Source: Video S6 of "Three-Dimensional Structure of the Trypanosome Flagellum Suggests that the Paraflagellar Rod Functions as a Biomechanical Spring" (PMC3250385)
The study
The authors use electron tomography of stained, resin-embedded and of frozen-hydrated flagellar skeletons to work out the architecture of the T. brucei flagellum, which contains a 9+2 axoneme and an extra-axonemal paraflagellar rod. T. brucei is a parasite with a single flagellum that is attached laterally to the cell body.

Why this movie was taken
Unlike the paper's other videos, which show tomography data or models, this one shows a live cell. It illustrates the movement that the flagellar structures have to accommodate. The caption says only that it is one procyclic-form T. brucei cell. The study cultured procyclic 29-13 cells, but the strain in this movie is not stated, and no treatment is mentioned. It is a single greyscale panel with no fluorescent marker described; the microscopy method is not given. There are 180 frames of 320 by 240 pixels, with no printed clock, scale bar or labels; frame interval and scale are unknown. The small dark spots in the background are not identified.

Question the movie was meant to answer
How do the flagellum and cell body of a live procyclic trypanosome move and change shape over time, and does the cell change position?

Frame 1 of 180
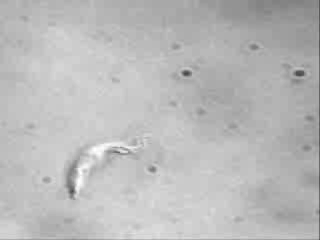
The cell is a single procyclic trypanosome, the form that lives in the tsetse fly midgut, and its body is held in a strong arc that tapers into a thin, kinked end. That thin end is probably the anterior, where the flagellum runs past the body as a short free tip, which would make the thicker, blunter end the posterior.

In *T. brucei*, the flagellum emerges from a pocket near the posterior and is attached along the body toward the anterior. Dyneins slide the doublet microtubules of its 9+2 axoneme to produce bends, which usually start at the tip and travel toward the base, pulling the cell forward tip first. The paraflagellar rod must bend with the axoneme, and because the flagellum is attached, its bends also deform the body, whose microtubule corset resists and springs back.

Here the tight bend near the anterior and the broad curve of the body fit a flagellum loading a flexible cell. The paired fine lines just behind the tip may be the flagellum beside the narrowing body. The tip itself is faint, either from fast beating or from lying out of focus. One frame cannot show wave direction or swimming, so the coming frames must test whether bending propagates and whether it moves the cell.

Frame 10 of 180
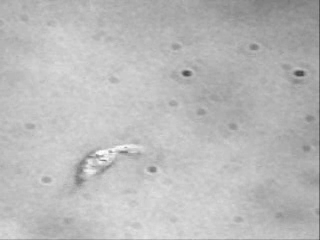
The flagellum is beating actively and flexing the whole body, while the cell creeps tip first by a little under a tenth of its visible length. The thin end swings from side to side between neighbouring frames, far more than the blunt end, which strengthens its identification as the anterior with the free flagellar tip. The body straightens slightly at frame 3, folds into a deep hook at 5 and again at 7, and by frame 10 has opened into a shallower arc. Axonemal bending is probably transmitted through the lateral attachment, with the elastic microtubule corset helping the body recover.

By frames 9–10 the body looks shorter and broader in the middle, its posterior fades, and granular detail appears in the mid-body. A trypanosome cannot shorten this fast, so it has probably rolled and tilted, bringing a different face or focal level of the body into view. The tip changes too much between frames to show wave direction. The paired lines noted earlier may be one flagellum caught at two positions within a frame.

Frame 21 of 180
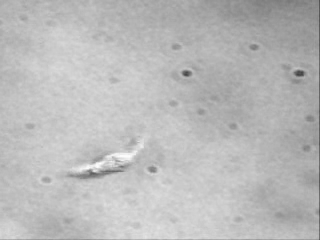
The cell has reversed its curvature, and the reversal is so much slower than the flagellar beat that it probably reflects the curved body rolling about its long axis more than one bend passing through it. From frame 11 to 20 the thin anterior changes shape almost every frame, while the body turns over only once. The posterior swings abruptly between frames 14 and 15 onto the line of the body, leaving a nearly straight cell, and by 19 the whole cell is bowed the other way. The mid-body shows its granular detail throughout, and the dark shading moves to what is now the convex edge, as expected if a new face is turning toward the viewer.

Axonemal bends passed through the lateral attachment, resisted by the corset, may contribute. Because the reversal spans several front-end beats, with the posterior turning before the front is fully bowed, it says nothing about the direction of the flagellar wave.

The body looks long and slender again, supporting the earlier reading of tilt rather than true shortening. It has reoriented while its middle advanced tip first by slightly under a tenth of its length.

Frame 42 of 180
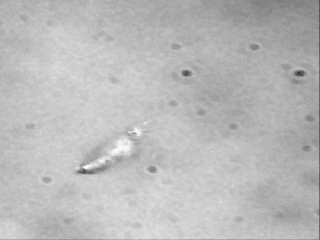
The flagellum now bends the front of the cell much more than the rear. From about frame 24 the anterior third repeatedly swings up into a sharp hook while the posterior stays in a shallow arc: the hook opens at 25, returns at 26–28, and comes and goes until about 38. The body is thinner and probably more flexible toward the front, so it yields more there. The tip beyond the hook smears within single frames, so it is still beating faster than the body can follow. The hook stays in the front third each time, so it does not show which way the wave runs.

The granular detail of the mid-body disappears as the bow deepens, leaving a smooth body, which suggests that the cell is still rolling and now presents another face or focal level. By frame 39 the hook has opened and the cell has turned onto a steeper, straighter axis, probably through further rolling and tilt, perhaps with elastic recoil of the corset. The narrow anterior appears as a separate spot beyond a faint gap, consistent with part of it curving out of focus.

The whole body, and not only its ends, finishes farther in the anterior direction by about a tenth of its length, so slow tip-first swimming is likely.

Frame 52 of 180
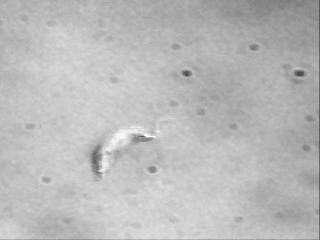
The flagellum's free tip is now resolved, and its bends change faster than those of the body. By frame 45 a thin thread extends past the narrowed body, which firmly supports calling this end the anterior. The thread is gently curved through frame 49, arches near its far end by frame 50, and by frame 52 is sharply kinked where it leaves the body. That order would suit a bend moving from tip toward base, but the kink may be a separate bend, so the wave direction stays tentative.

Meanwhile the body goes from nearly straight to a deep, smooth bow on the same side as in frame 1. The posterior swings abruptly between frames 44 and 45, then more slowly. The first reversal showed a granular mid-body, but this return passes through a smooth one. A body simply bending back and forth should show the same face both ways, so the difference favours rolling onward in one sense. Procyclic cells are known to rotate about their long axis as they swim, because their shape is chiral [PMC5308837].

The gap behind the anterior closes and the body looks longer, supporting the earlier reading that part of it had left the focal plane. The whole outline also advances slightly tip first.

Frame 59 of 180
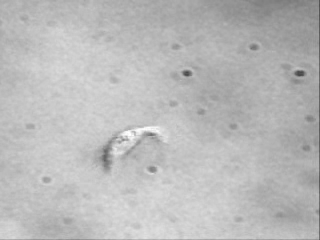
The flagellum is beating rhythmically, and its front-end bends repeat about every two to three frames. The arched or kinked free tip recurs at frames 52, 55 and 57. The closest matches lie five frames apart (52 and 57, 53 and 58, 54 and 59), which probably means that five frames hold two apparent beats. Because the frame interval is unknown, the true beat could be faster still and undersampled.

Across these repeats the sideways swings are largest at the free tip and shrink toward the mid-body, and the tip's swing comes earlier in the cycle than that of the narrowed body behind it. This favours a tip-to-base wave, although undersampling could reverse the apparent order. The posterior stays in a broad arc, so the bends seem to fade as they meet the thicker, stiffer body.

The cell moves slightly more than a tenth of its length tip first, better evidence for slow swimming than before. The broader mid-body and returning granular detail at frames 58–59 suggest that rolling continues too.

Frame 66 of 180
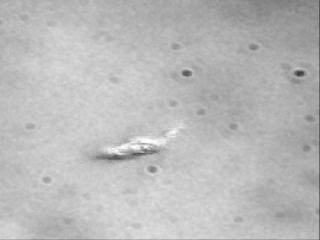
The flagellum keeps beating at the front while the body unwinds from its arc. The downturned front flattens at frame 60 and steps upward into the free tip at 61, 63 and 66, continuing the rapid two-to-three-frame beat. The posterior swings outward far more gradually and by frames 65–66 even curves slightly the opposite way, leaving the cell nearly straight.

This unwinding outlasts several beats, so it is not a single bend passing through the cell. The mid-body again shows the granular detail seen at the first reversal, around frames 15–20, and the body again goes from arch through straight toward the opposite bow. The same face returning at the same stage of the shape change is what a curved cell should show after about one full turn on its long axis, so continued rolling is the best explanation. Elastic recoil of the microtubule corset may add to it. Procyclic cells can look as if they flip, because their stiff posterior is not deformed by the flagellar wave [PMC5570225].

Straightening moves the two ends apart, but the thick body as a whole also advances slightly tip first.

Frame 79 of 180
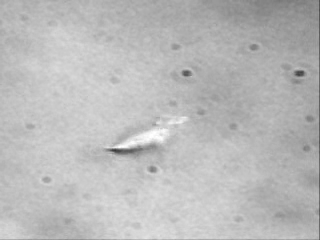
The flagellum bends the front of the body into a hook again and again while the whole cell settles into a shallow bow opposite to its earlier arch. From the nearly straight shape, the mid-body flexes by frames 68–69. The anterior is already hooked at 71–72, opens at 73, is steeply hooked again at 75 with the free tip curving back the other way, and has opened by 77. These are successive beats of about three frames, so the bend is not seen to travel forward along the body, and neither the tip nor the front clearly leads here.

The granular mid-body gives way to a smooth one as the bow forms, as it did around frames 25–35, which fits a second turn of the same roll. By frame 79 the body looks shorter and broader, with the tip offset beyond a faint gap, again suggesting tilt or roll. Its posterior tapers to a sharp point, so the bluntness in frame 1 was probably an effect of orientation or focus; the free flagellum still identifies the anterior.

The posterior first extends backward as the cell bows, but the thick body and its centre advance tip first by about an eighth to a seventh of the cell's length. Tilt alone would not carry the centre forward, so the cell is swimming slowly.

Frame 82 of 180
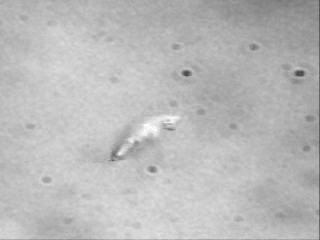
The flagellum sweeps the front of the cell through a rapid stroke, and the body counter-rotates. The anterior points steeply outward at frame 80, reaches forward as a thin arm with a slightly downturned end at 81, and curls over at 82. Meanwhile the body turns the opposite way onto a steeper axis, its posterior swinging outward fast enough to smear at frames 80–81. At this scale viscosity dominates and inertia is negligible, so a freely suspended cell has no net torque, and a stroke at one end should turn the rest back. Rolling probably adds to it.

The downturn appears at the far end before the front curls, which suits a tip-to-base bend, but three frames cannot settle it. The gap behind the anterior has closed, supporting the tilt explanation. The doubled dark lines under the curled front again look like one fast-moving structure caught at two moments within a frame. The two ends draw together as the cell bows, so this is reshaping and reorientation, with no clear forward swimming.

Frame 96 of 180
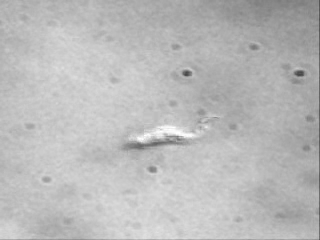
The flagellum beats strongly at the front while the cell rolls through its arched pose and starts to unwind. The front curls down at frames 85, 87, 90 and 92 and reaches forward at 86, 89, 91 and 94, so these are alternating phases of a beat lasting two to three frames. By frame 87 the posterior swings almost perpendicular to the front. It stays bent until 95, then lines up abruptly by 96. Because the front opens and closes many times before that, the unwinding does not simply spread from front to back.

The free flagellum shows its own bending most clearly at frame 91, arching well past the narrowed body; it is nearly straight at 94 and steps outward at 96. Over these beats the tip's sideways swing comes earlier in the cycle than that of the narrowed body, which again favours a tip-to-base wave, unless undersampling reverses the order. Granular detail returns to the mid-body after about 91, as in the two earlier unwindings, so the posterior's sudden swing probably belongs to the roll, with elastic recoil of the corset perhaps helping.

Against the stationary spots, both ends and the mid-body finish farther in the anterior direction, by about a sixth of the cell's length, supporting modest tip-first swimming.

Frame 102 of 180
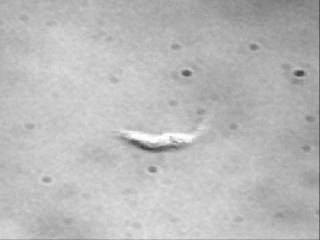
The flagellum keeps driving rapid bends at the front while the body reverses its curvature more slowly. The posterior half flips into the opposite bend mostly between frames 96 and 97, then the bend deepens until the whole cell is one smooth bow by 102. The mid-body is strongly granular from 97 to 101, as it was at the same stage of the two earlier reversals to this side, and the detail fades as the bow forms. This repeated pairing, together with the abrupt start and the stronger shading along the outer edge, supports rolling as the main cause. As the posterior swings one way the mid-body shifts the other, as expected if a moving cell's sideways forces must balance in viscous fluid.

The anterior cycles about every three frames: the tip is thin and extended at 96, 99 and 102, but short and thick at 98 and 101. This is close to the earlier rhythm of two to three frames, although the beat may be undersampled. Wave direction cannot be read from so short a stretch.

The posterior extends backward without the tip advancing, so reshaping outweighs the very small forward shift of the body's centre.

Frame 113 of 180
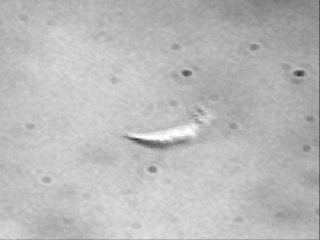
The flagellum keeps beating hard at the front while the body holds almost the same shallow bow, so most of the bending now stays in the anterior. The thin, gently curved tip of frame 102 gives way to a front bent almost at a right angle to the body at 106. The front is smeared forward at 107, sharply upturned again at 109, and stepped at 111, with the free flagellum running forward beyond the bend. By 113 it blurs into several streaks, probably one fast-moving flagellum caught at successive positions.

The matching shapes at 106 and 109 fit the roughly three-frame cycle, although undersampling remains possible, and wave direction is not clear here. The thicker, corset-stiffened body probably damps these bends, turning only slightly as its front rises. The mid-body has lost its granular detail and looks smooth, as in the earlier bows to this side, which fits the continuing roll.

While the posterior ends slightly farther forward, the thick body and its centre advance tip first by about a seventh of the cell's length. With the body's shape nearly unchanged, this is among the clearest swimming so far.

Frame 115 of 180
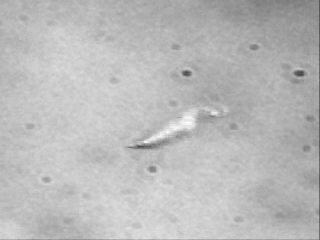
The flagellum drives another fast stroke at the front, and the body swings in response, pivoting about its middle. At frame 114 the front of the body bends upward into the beating tip. By frame 115 the free flagellum has folded over forward, with a dip and a slight upturn along its length, while the body has straightened onto a steeper axis, its front raised and its posterior lowered. The flagellum and body thus turn in opposite senses, as in the stroke around frame 82, which fits a balance of torques in viscous fluid.

The posterior appears double at frame 114, so it moved noticeably within that one frame. This supports reading the doubled lines near the front as one moving structure, and shows that the thicker body can also turn quickly. Elastic recoil or some rolling probably helps it straighten.

Two frame steps cannot settle wave direction. The mid-body hardly advances, so the cell reorients without clear forward swimming.

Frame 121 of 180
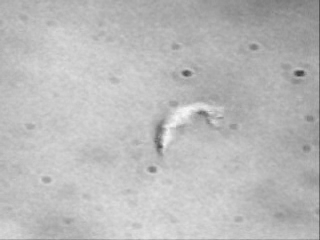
The flagellum beats for several frames with little change in the body, then the whole cell turns abruptly into a hook. From frames 115 to 119 the body stays nearly straight while the front changes rapidly: the stepped anterior of 115 recurs at 118, and the smoother body outline with a dark patch below the anterior at 116 recurs at 119, supporting the roughly three-frame cycle, though undersampling is still possible.

The posterior smears at frame 120 and by 121 has swung beneath the body, while the front curls down on the same side and the mid-body arches the other way, as a sideways force balance would require. Both ends move almost together, so this gives no wave direction. The smooth, straight body passing into an arch repeats what happened around frames 42–52 and 80–87, and the dark edge again moves to the new convex side. Rolling of an already curved cell is therefore the likeliest cause of the flip, while bending of the attached flagellum against the corset's stiffness may deepen it.

The ends draw together through folding, yet the middle of the body moves tip first by about a tenth of the cell's length in only six frames, so the cell is also swimming.

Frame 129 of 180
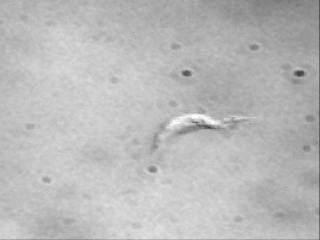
The flagellum has settled into a regular beat that rocks the front of a body still held in an arc. The hook of frame 121 partly springs open by 122, the posterior smearing as it swings outward, probably helped by corset recoil. The same shapes then recur about every three frames: the downturned front with a stepped free tip at 122, 125 and 128, and the flattened front with an extended tip at 126 and 129. This is the clearest support yet for the three-frame cycle.

Twice the tip points or steps outward (125, 128) one frame before the anterior body flattens (126, 129), and over the whole run the tip's swing comes earlier in the cycle than that of the narrowed body, which favours a tip-to-base wave; with only about three samples per apparent cycle, undersampling could still disguise direction. The mid-body bows outward when the front dips and sinks as it lifts, so the beat flexes the body too, but the posterior sways only slightly. That suggests the bends weaken toward the thicker rear.

The posterior tip hardly advances and the free tip's extra reach partly reflects uncurling, but the thick body between them moves slightly tip first, so slow swimming continues.

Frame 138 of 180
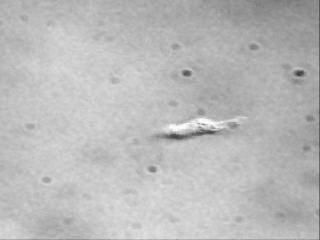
The flagellum keeps its regular beat at the front while the rear of the body unwinds from its arc, a slower shape change that outlasts single beats. The extended tip recurs at frames 129, 132, 135 and 138, extending the three-frame cycle; between these phases the front dips, and at 133 and 137 the free tip is lost from view. The posterior changes little through 133, swings abruptly outward by 135, and is nearly in line with the body by 138. As it rises, the mid-body sinks, as expected if sideways forces balance. The same late, sudden swing with a granular mid-body ended the earlier arches at about frames 15, 65 and 96, so it probably belongs to the roll, with corset recoil perhaps helping.

Straightening should lengthen the cell's outline, yet by 138 it looks shorter and broader, so the cell is probably tilted or partly out of focus as well. Neither end advances at matching beat phases, while the middle of the body shifts forward by only about a twentieth of the cell's length, so any swimming here is small. The tip's swing still comes earlier in the cycle than that of the narrowed body, favouring a tip-to-base wave within the limits of the sampling.

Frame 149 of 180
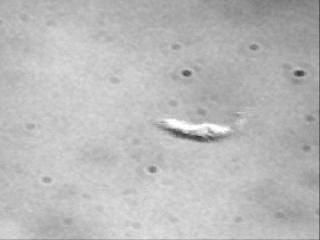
The flagellum keeps beating against a body that stays nearly straight until frame 148, then the whole cell flips into the opposite bow by 149. The downturned front recurs at frames 140 and 143, and the raised, streaked front at 142 and 145, so the roughly three-frame cycle continues. However, the extended phase expected at 147 is replaced by a short, thick front, so the rhythm has slipped or is not exactly three frames.

During those beats the posterior turns only slowly and the mid-body keeps its granular detail. At 149 the posterior has swung outward while the mid-body has sunk, and the free flagellum appears as a faint, steeply raised trace ending in a forward streak. Opposite movements of the ends and middle fit the balance of sideways forces. The granular, straight body passing into this bow repeats the sequence of frames 15–20, 66–70 and 97–102, although it takes longer this time. Rolling of an already curved, foreshortened cell is therefore the likelier cause, with bending of the attached flagellum perhaps contributing.

The change is too abrupt to show wave direction, and the posterior has not advanced. The cell makes very little headway during this slow stretch of the roll.

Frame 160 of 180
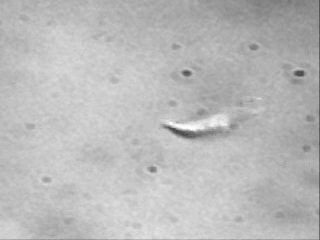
The flagellum keeps beating at the front while the body holds the bow it adopted by frame 149, so the curvature is reshaped, not reversed. The front stretches into a thin tip at frame 151, hooks sharply upward at 153, and steps forward again at 156. By 158 the bow is deeper and the posterior raised; by 160 the posterior has dropped while the front lifts into two forward streaks, probably one fast flagellum.

The deepest part of the bow lies farther back when the front extends (151, 160) and farther forward at 153 and 158. This suggests that beat forces reach the mid-body through the attached flagellum, although tilt could also shift it. The likeness of 151 and 160 fits the three-frame cycle. The mid-body has again become smooth as the bow deepened, as in each earlier bow to this side, so the cell is probably still rolling.

The body looks shorter with a faint anterior at 160, so tilt affects its outline, but the thick body and its centre have moved tip first by slightly under a tenth of the cell's length since 149. Swimming continues at a modest pace.

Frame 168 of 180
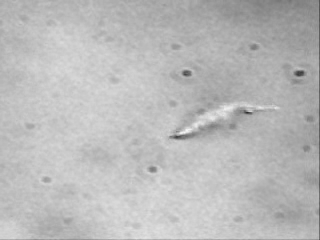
The flagellum keeps beating at the front while the cell unwinds its bow and begins to arch the opposite way. By frame 163 the front already turns over into a forward-pointing free tip while the rear keeps its old curve, a shallow S. The posterior then swings outward as the mid-body moves the other way, straightening by about 165–167. By 168 the sharpest bend lies where the narrowed anterior meets the outstretched flagellum.

This reversal spans several beats, and it passes through the same smooth, steeply inclined, straight pose as around frames 42, 80 and 117, never through the granular one seen on the way back. The two kinds of reversal therefore alternate in a fixed order, which is what a curved cell rolling steadily in one sense should show. Axonemal bending and corset recoil may shape each step. Because the change is slower than the beat, its order along the body does not show wave direction.

The cell looks longer as its front becomes visible again, supporting tilt at 160. The whole cell, including its thick body, moves tip first by about an eighth of its length in eight frames, among its fastest advances.

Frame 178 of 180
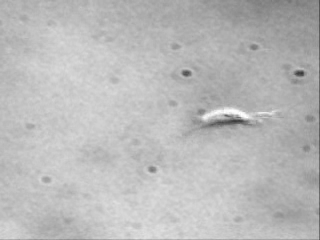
The flagellum beats strongly at the front while the whole cell passes into a deepening arch, which flattens briefly at 178. The front starts to turn down at frame 170, and by 171 the body is more strongly bowed with its posterior steeper. At 173 the free tip curls tightly beneath the front. By 176 the posterior hangs almost perpendicular to the mid-body while the flagellum steps down and then forward, showing opposite bends along its length.

The roughly three-frame rhythm persists: a downturned front leading into a forward-pointing thread appears at 171, 174 and 177, and the deeply curled front at 173 and 176. The tip's swing again comes earlier in the cycle than that of the narrowed body, favouring a tip-to-base wave unless undersampling reverses the order. The arch follows the smooth straight pose as in earlier turns, so rolling probably brings it into view while bending of the attached flagellum deepens it. The smeared posterior at 175 and its faint trail at 178 indicate fast movement, tilt or both, and the shorter body at 178 favours some tilt.

The tip stays at about the same place because the front is folding, but the thick body moves tip first by slightly more than a tenth of the cell's length, so swimming continues.

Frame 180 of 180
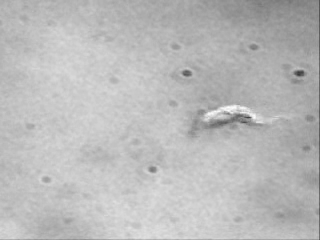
The flagellum makes one more fast stroke at the front while the body tightens its arch and stays in place. At frame 179 the front curls downward and the free tip is lost from view; by 180 the narrowed anterior still slopes down, but the free flagellum runs forward from it as a faint thread, a bend in the opposite sense. The posterior drops to a steeper angle between 178 and 179 and holds there. With both ends lowered and the mid-body slightly raised, the sideways forces again appear balanced. The faint posterior is probably tilted out of focus, so the arching may include some rolling.

Against the stationary spots, the rear of the thick body hardly moves in these two frames. Across the movie, the flagellum continually bends the flexible body, most strongly toward the anterior. The slower reversals of the whole outline recur in a fixed order about four times, as expected of a curved cell rolling about its long axis. The cell meanwhile travels tip first by about one and two-thirds of its visible length. The front-end beats favour a tip-to-base wave, but the unknown frame rate leaves this unproven.

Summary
The attached flagellum works as a motor on a flexible, curved body, and the cell swims tip first while apparently rolling about its long axis. In *T. brucei*, dyneins bend the axoneme together with the paraflagellar rod, and lateral attachment passes the bends to the body, whose microtubule corset resists and probably springs back. Here the front beats about every 2.5–3 frames (five-frame matches hold two beats). Its sideways swings are largest at the tip and shrink several-fold by the mid-body, while the posterior mostly holds its shape and then swings abruptly.

A slower cycle of about 43 frames is laid over the beat. The body is arched near frames 5, 55, 91, 126 and 177 and bowed the opposite way near 32, 74, 110 and 157. It passes from arch to bow with a granular mid-body (about 19, 66, 99, 144) and back with a smooth one (52, 83, 119, 167). This order never reverses, which fits about four turns of roll in one sense. Procyclic cells are known to rotate as they swim because of their chiral shape [PMC5308837].

The cell advances in nearly every interval, covering about 1.7 times its visible length in 180 frames, roughly 0.4 lengths per turn.

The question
The movie answers this largely. The flagellum bends the front most: the free tip changes shape at frames 45–52, and the anterior hooks repeatedly at 24–38 and 71–75. The whole outline reverses at about 14, 44, 65, 81, 96, 117, 142 and 166, probably mainly by rolling, with bending and corset recoil adding to it. The cell clearly changes position, moving tip first relative to the background spots, slowest at 138–149 and fast at 115–121 and 160–168. Swimming is the likeliest cause, but the spots never move and may lie on the glass or optics, so fluid drift is not fully excluded. The tip's swing usually comes earlier in the beat cycle than that of the narrowed body, so a tip-to-base wave is favoured. Because the frame rate is unknown, undersampling could reverse that order. True beat rate, speed and the handedness of the roll remain unresolved.

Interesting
First, the alternating granular and smooth reversals suggest steady rolling, not a body rocking or bending back and forth. I am fairly confident, although a slow helical bend travelling along the body, combined with focus changes, could look similar. Three-dimensional imaging with a spot label on the body surface would decide.

Second, the beat fades toward the thicker posterior (57–59, 122–129), which then seems to flip (14–15, 44–45, 96–97, 148–149). In procyclic cells the stiff posterior is reported to resist the flagellar wave and give a flipping appearance [PMC5570225]. I am confident of the pattern but less so of the cause, which could also be weaker axonemal bending there. Curvature could be compared in cells whose flagellum is detached by depleting an attachment protein.

Third, roughly 15 apparent beats occur per turn, and forward progress slows when the roll is slow (138–149). Hydrodynamic drag on a chiral body would link travel to rotation, but one cell is weak evidence. Recording at hundreds of frames per second, in media of different viscosity, would test the link and settle wave direction.

